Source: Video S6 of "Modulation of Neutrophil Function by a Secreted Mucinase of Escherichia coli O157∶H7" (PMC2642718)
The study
The authors treat neutrophils isolated from human blood with StcE, a zinc metalloprotease secreted by E. coli O157:H7 that cuts mucin-type glycoproteins, or with E435D, a point mutant of StcE without proteolytic activity, and test neutrophil functions including adhesion and migration.

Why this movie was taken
It is one of a set of six comparing non-directional movement of neutrophils given human serum albumin (protein control), StcE or E435D, each without or with the chemoattractant interleukin-8 (IL-8). This one is E435D with IL-8. Cells were plated on a fibrinogen-coated dish with the protein (12.5 µg/mL per the legends; the methods say 8.33) for 30 min at 37°C, with IL-8 (1.25 nM) added for the last 5 min. Single panel, 20× phase contrast, no fluorescent marker; one frame every 15 s for 10 min (41 frames). No clock or scale bar in the frames.

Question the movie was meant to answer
How do IL-8-stimulated neutrophils treated with the inactive mutant move, and what shapes do they take, over 10 min?

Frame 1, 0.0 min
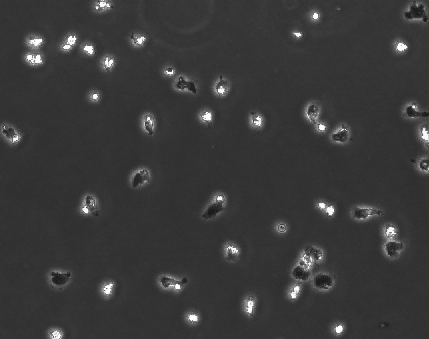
Human neutrophils crawl by pushing out an actin-rich lamellipod at the front and retracting a narrow rear, the uropod, with myosin II. IL-8 binds CXCR1 and CXCR2, and in earlier work their Gi signalling drives actin assembly through PI3K and Rac and activates β2 integrins; Mac-1 then grips fibrinogen, the coating here. IL-8 was added to the dish without an imposed gradient, so each cell must choose its own front, and any crawling should be chemokinesis rather than directed migration. Active StcE cuts mucin-type glycoproteins such as CD43 and CD45 on neutrophils (PMC6222108). E435D cannot cut them, but it may not be inert, because an inactive StcE point mutant still binds mucin domains (PMC9209528). This movie therefore asks how stimulated cells behave with the protein present and its proteolysis absent.

The population is already mixed at the start. Many neutrophils are compact and phase-bright, so still thick and probably weakly spread, while others have flattened on the fibrinogen into phase-dark, irregular bodies. Several look polarised: one in the close-up has a broad body tapering into a thin process, probably a uropod, though one frame cannot say which end leads. A few cells touch in small clusters. Adhesion and shape change have therefore begun in part of the population; whether these cells travel remains to be seen.

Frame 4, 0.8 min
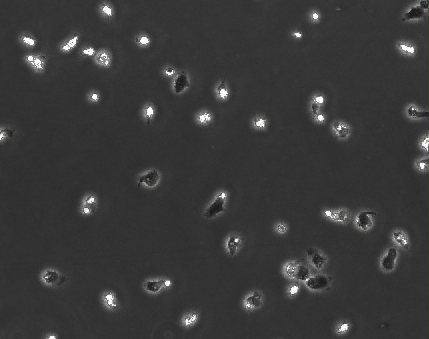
Some of these neutrophils are already crawling, by protrusion and rear retraction, but most change shape more than they travel. In 45 s the typical cell's centre shifts by about a quarter of a cell length, and the most active cells by about half to four-fifths, some left, some right, some up or down the field. Several small bright cells stay put, so this is not drift, and the lack of a shared heading fits chemokinesis.

The tapered cell from the close-up swings its body away to one side while the thin process shortens and stays attached behind, which supports the earlier reading of a uropod; myosin II contraction and integrin release probably pull it in. Other crawlers also trail thin tails or bright knobs. Beside it, a bright two-lobed object spreads a flat, grainy front toward it and keeps one thick knob at the rear, so it is probably one cell polarising rather than two. Bright and dark forms interconvert as cells flatten or thicken, so brightness marks a momentary shape, not a fixed class. The long central cell, though polarised, has barely advanced.

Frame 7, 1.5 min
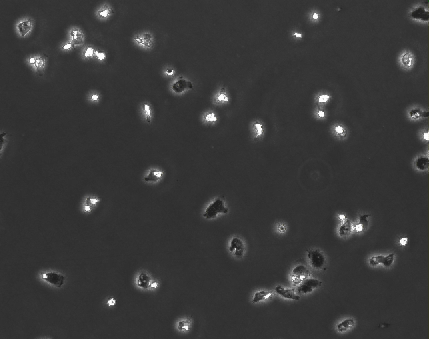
The crawling neutrophils keep remodelling and often steer by growing a new front, as expected when IL-8 stimulates without a gradient to fix the axis. The knobbed cell swings its front down past its neighbour, and the knob follows, supporting one cell with a uropod rather than two cells. That neighbour advances until the two touch, stretching because its thin tail remains anchored, probably through integrins not yet released. To their right, a dark cell pushes a fresh lobe out to the side while its old narrow end trails, leaving a waisted body.

Spreading and rounding run side by side. Near the lower cluster, a bright cell flattens within 15 s, then elongates; elsewhere two grainy, spread cells shrink to compact bright bodies, probably by contraction and partial loss of adhesion. The long central cell flattens its bright tip and widens there, still barely advancing. Several small bright cells remain immobile, so shape activity and travel are only loosely coupled.

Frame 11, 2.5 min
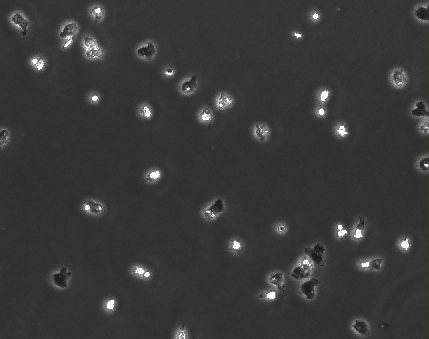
Stimulated neutrophils alternate between gripping the fibrinogen and letting go, and contact between cells is brief. The two that had met both thicken and pull apart within about 30 s. The knobbed cell draws its grainy front into a compact, phase-bright body, while its neighbour contracts but keeps its thin tail outstretched. Actin protrusion has probably collapsed while myosin II contraction continues. Contact may have triggered this, but a spread central cell with no neighbour also rounds up, so contact is not required.

Elsewhere spreading wins: several bright cells near the upper clusters and field centre flatten. The waisted cell fills its waist as both ends move left, so its rear is following. In the lower cluster, a long dark cell slips free, turns up the field and leaves a tail behind.

Adhesions therefore still release with E435D present, though comparison with albumin needs the other movies. Several small bright cells still have not moved.

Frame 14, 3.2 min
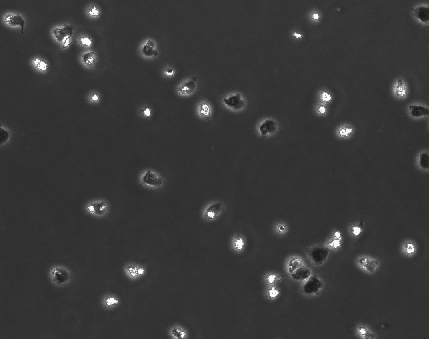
These neutrophils keep switching between flat and thick forms, and neither form alone predicts travel. Three well-separated cells near the upper centre and mid-field flatten into phase-dark bodies, probably as renewed actin protrusion and integrin contact spread them on fibrinogen. One stretches within 15 s, tapers at one end, then draws that end in and shifts the other way, a short protrusion-retraction cycle.

The knobbed cell instead stays thick yet moves down the field, knob trailing, until it touches the dark, spreading cell of the lower cluster. Crawling therefore does not require a broadly flattened body. Its former neighbour mostly reels in its thin tail, consistent with delayed uropod release. The long central cell thickens and withdraws its dark tip without advancing, suggesting a failed protrusion.

In the upper-left cluster, a grainy mass resolves into two bodies, probably cells that had been pressed together. Several small bright cells remain immobile.

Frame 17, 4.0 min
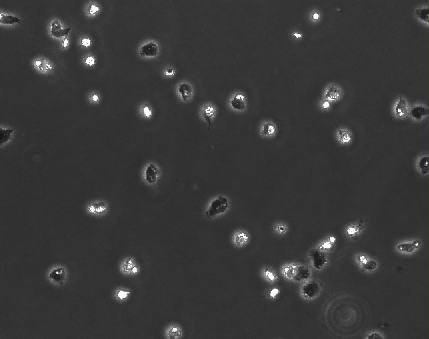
The neutrophils keep trading spread for contracted forms, and polarity can appear within one 15 s step. A compact cell near the right edge stays round until 3.8 min, then lies flat and elongated by 4.0. That speed suggests fast actin assembly with integrin engagement, rather than slow growth.

Spreading is also undone quickly. A mid-field cell that flattened earlier thickens and shrinks, and a neighbour starts to, probably as myosin II contraction outpaces protrusion. Nearby, another cell flattens throughout.

Travel continues in scattered directions. The tailed cell at the upper left crawls off the field with its taper behind, a clear uropod, while the knobbed cell presses down onto its dark neighbour, knob trailing. In the upper-right pair, one body flattens and shifts while the small bright body follows, so this may be one cell with its rear.

The former neighbour's thin tail was not lastingly reeled in: it fades, then a grainy dark extension occupies that side again, so it may be partly a repeated protrusion.

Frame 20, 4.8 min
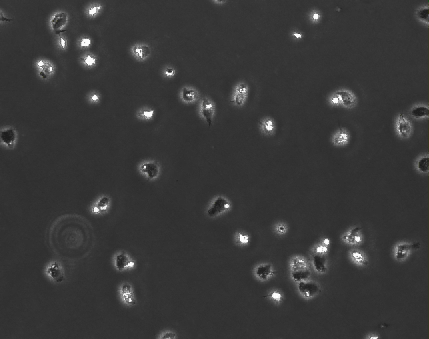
These neutrophils show the whole crawling sequence: commit to a front, advance, and drag a rear. Near the right edge, the elongated cell piles its body toward one end while the other narrows to a thin tail, so front and rear separate within about 30 s. Above it, a cell leaves its dark neighbour and moves down the field by nearly a body length, taper behind, another brief contact ended by crawling. In the upper-right pair, the bright body stays attached as the flattened part shifts and rotates, strengthening the reading of one cell with a uropod.

Spreading also proves reversible within one cell. A flat upper-central cell rounds up within 15 s, then elongates and flattens again by 4.8 min, probably as myosin II contraction gives way to renewed actin protrusion. Contraction is therefore not commitment to detachment. The former neighbour re-spreads almost in place, still extending its dark process, while several small bright cells remain immobile.

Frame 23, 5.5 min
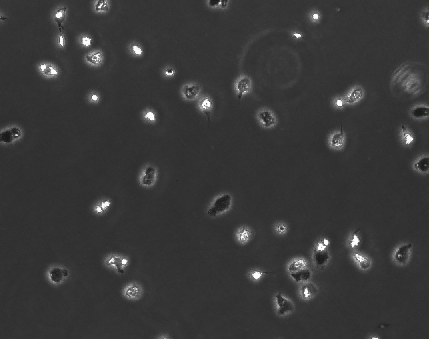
These neutrophils expose a lag between moving the front and freeing the rear. In the upper-right pair, the flattened part elongates away while the bright knob stays almost fixed, drawing the join into a narrow neck. That fits a uropod held by unreleased integrins, though a second, small adhering cell remains possible. At the upper left, a body likewise crawls up the field, stretching a thin dark bridge to the bright body behind, and the cell that crawled off the field there still has its tail tip held at the edge.

Near the right edge, the elongated cell draws in its tail by about 5.2 min, then shows a small dark lobe at that same end. Below the upper-right pair, a cell spreads and shows a thin tail. The re-spread upper-central cell edges up the field and forms a tail behind, completing its recovery of polarity.

Neighbours keep opposite rhythms: beside the lower cluster one bright cell flattens and elongates while the next contracts around a thin tail. This suggests cell-autonomous switching between actin protrusion and myosin II contraction. The long central cell flattens completely yet barely moves, so spreading still doesn't ensure travel.

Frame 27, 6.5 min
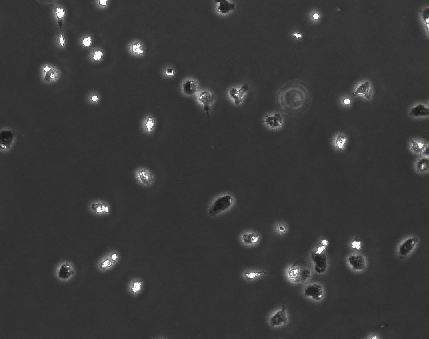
A held rear stretches here without clearly letting go, and in another cell the rear turns into a front. In the upper-right pair, the flat body advances with its rear drawn to a thin dark point aimed at the bright knob. A narrow gap is visible by 6.5 min, yet the knob has crept after the body by nearly half a cell length, so an unresolved tether probably still joins them, whether the knob is a uropod or a small adhering cell. At the upper left, the thin bridge shortens until a gap opens, probably as its adhesion fails.

To the right of the lower cluster, the elongated right-edge cell reverses its polarity. The lobe at its former tail end broadens from 5.5 min and the body follows by about half a cell length, retracing its earlier path. Neutrophil-like cells that are slow or weakly polarised are also the easiest to reverse experimentally (PMC8595366).

Near that cluster, a compact neutrophil keeps its thin tail until 6.0 min, then withdraws it over about 30 s without travelling. The cell just below flattens steadily from bright to dark, so the two keep opposite rhythms. The cell that had left its dark neighbour moves down until it touches another, while several small bright cells remain immobile.

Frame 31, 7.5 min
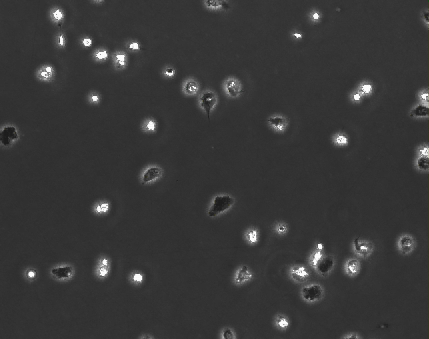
Neutrophils in contact switch shape in opposite directions here, so spreading still looks cell-autonomous. Right of the lower cluster, the compact bright cell that had withdrawn its tail flattens and pushes out lobes over about a minute, while the dark cell it touches elongates, then contracts. Left of the cluster another two swap rhythms: a contracted cell draws in its own tail by about 7.2 min while it spreads and moves over half a cell length to the opposite side, supporting that tail as a rear, and the flat one below rounds up, probably by myosin II contraction. The elongated right-edge cell also shortens, losing polarity.

The knobbed cell slides alongside its dark neighbour, so contact does not stop it. In the upper-right pair, the flat body thickens almost in place while the bright knob is drawn up to it by about 7.2 min. That is delayed rear retraction, and it supports a tether that was never broken.

Some cells arrive from the fluid: a small round one drifts in blurred at the left edge, then comes into focus. Another appears abruptly among the upper-left cells and stays, probably attaching. Neither arrival is crawling.

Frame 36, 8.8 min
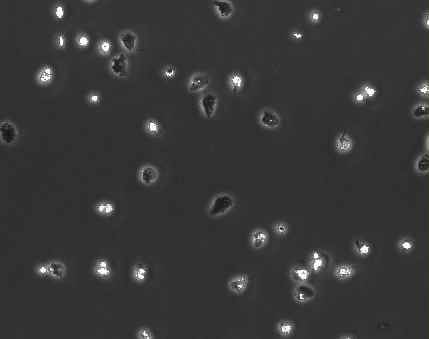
An anchored rear can reverse a neutrophil's advance. In the upper-central pair, the tailed cell spreads against its neighbour by 7.8 min while its thin tail lengthens. It then slides back toward the nearly fixed tail tip, broadening over the tail by 8.8 min. Its front probably lost grip while integrins still held the uropod. The neighbour meanwhile flattens and elongates away. Just to the right, a spread cell contracts and leaves a thin tail, and near the right side another flattens, then shows a tail within 15 s.

Regional rhythms diverge: in the upper-left cluster two bright cells become dark and flat within about 45 s, while a third spreads only briefly. Right of the lower cluster, three spread cells contract, probably by myosin II. The knobbed cell keeps moving down, knob trailing.

At the lower left, the small round cell that has just come down from the fluid reaches its dark neighbour within about 30 s and rests against it, while the neighbour shortens. That first rapid shift is probably settling rather than crawling, and the two then stay in contact. The long central cell still stays in place.

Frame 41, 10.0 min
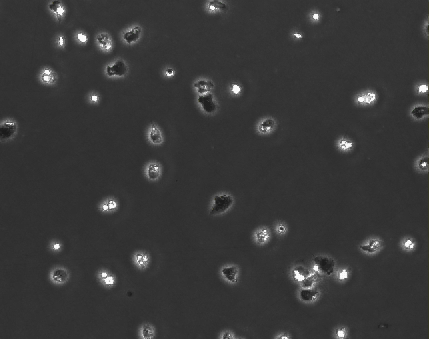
By the end, these IL-8-stimulated neutrophils are still polarising, crawling and letting go. At the lower left, the small cell that arrived from the fluid parts from its dark neighbour by about 9.5 min and keeps moving steadily up the field while the neighbour rounds up. It stays round, with no visible front or tail, so slow drift of a loosely held newcomer is at least as likely as crawling.

Tails resolve in two ways. Near mid-left, a bright cell flattens, advances down the field with a thin tail behind, then draws it in by 10.0 min, as expected when uropod integrins release. The tailed cell in the right half instead withdraws its tail by 9.2 min and rounds up; right of the upper-central pair, another collapses toward its tail into a small bright body. The pair's lower cell reverses again, losing its taper as it presses against its neighbour.

One lower-right cluster cell spreads broadly while another contracts. The long central cell remains polarised without travelling. Inactive StcE thus leaves shape cycling and crawling possible, but progress is limited: most cells kept in view throughout end within about one cell length of where they began, and only a few go farther.

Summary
Neutrophils crawl by actin-driven protrusion at the front, integrin grip on fibrinogen, and myosin II-driven retraction of the uropod; this machinery is known from other work, and only its shape changes are visible here. At 0.0 min, the IL-8-stimulated cells are already mixed: some compact and phase-bright, others flat and dark, several polarised. By 0.8 min the typical cell has shifted about a quarter of its length and the most active up to about four-fifths, in scattered directions. From 1.5 to 4.0 min they steer with new lobes, touch and separate, and switch between spread and contracted forms, sometimes within 15 s. Around 4.8 min several trail clear uropods. From 5.5 to 8.8 min some rears lag behind their fronts: one knob is drawn up late, one tail lasts until 6.0 min, one cell slides back toward its tail, and one right-edge cell reverses, its former tail end becoming the front. At 10.0 min cycling continues, while the long central cell has barely travelled and five small round bodies have never moved. Whether some trailing knobs are uropods or small adhering cells stayed uncertain.

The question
With E435D and IL-8, neutrophils take compact bright, flat lobed, elongated and tapered forms and interconvert between them, and they crawl in short, frequently redirected bouts without a shared heading. Many reshape almost in place; most of those kept in view end within about a cell length of their start, and a few travel two to four lengths. Inactive StcE therefore does not abolish motility or uropod release. It does not look like the albumin control, however. Tracked the same way across the companion movies, the median net movement in one minute is about a quarter of a cell length here, similar to active StcE with IL-8 (just under a third), and well below albumin with IL-8 (about two-thirds). Without IL-8, E435D cells move about an eighth of a length, so IL-8 probably raises movement. These are single movies per condition without a scale bar, so dish or donor differences remain possible, and proteolysis alone need not explain the slow movement.

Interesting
First, slow travel with E435D may not need cutting. An inactive StcE mutant still binds mucin domains (PMC9209528), so E435D could coat surface glycoproteins and hold cells down; more of the cell area is flat and dark here than with albumin and IL-8. This is a guess from one movie each. Replicate dishes, heat-denatured E435D and a mutant that cannot bind mucins would test it.

Second, persistent tails may limit progress: one cell slides back over its tail at 7.8–8.8 min, and another turns its tail end into a front at 5.5–6.5 min. Integrins may hold the rear after the front loses grip, and weak polarity would make reversal easier, as in neutrophil-like cells (PMC8595366). This is moderately likely; live actin and active-β2-integrin imaging, plus ROCK inhibition, could distinguish adhesion from contraction.

Third, five small round bodies stay fixed to within a tenth of a cell length for all 10 min. The one that moves late at the lower left is different, having arrived from the fluid at about 7.2 min. The fixed ones could be unresponsive or dying neutrophils, or other blood cells such as erythrocytes or platelets. Their immobility is clear, their identity is not. CD66b, CD235a, CD41, annexin V and nuclear staining, with IL-8 receptor staining on those confirmed as neutrophils, would tell.

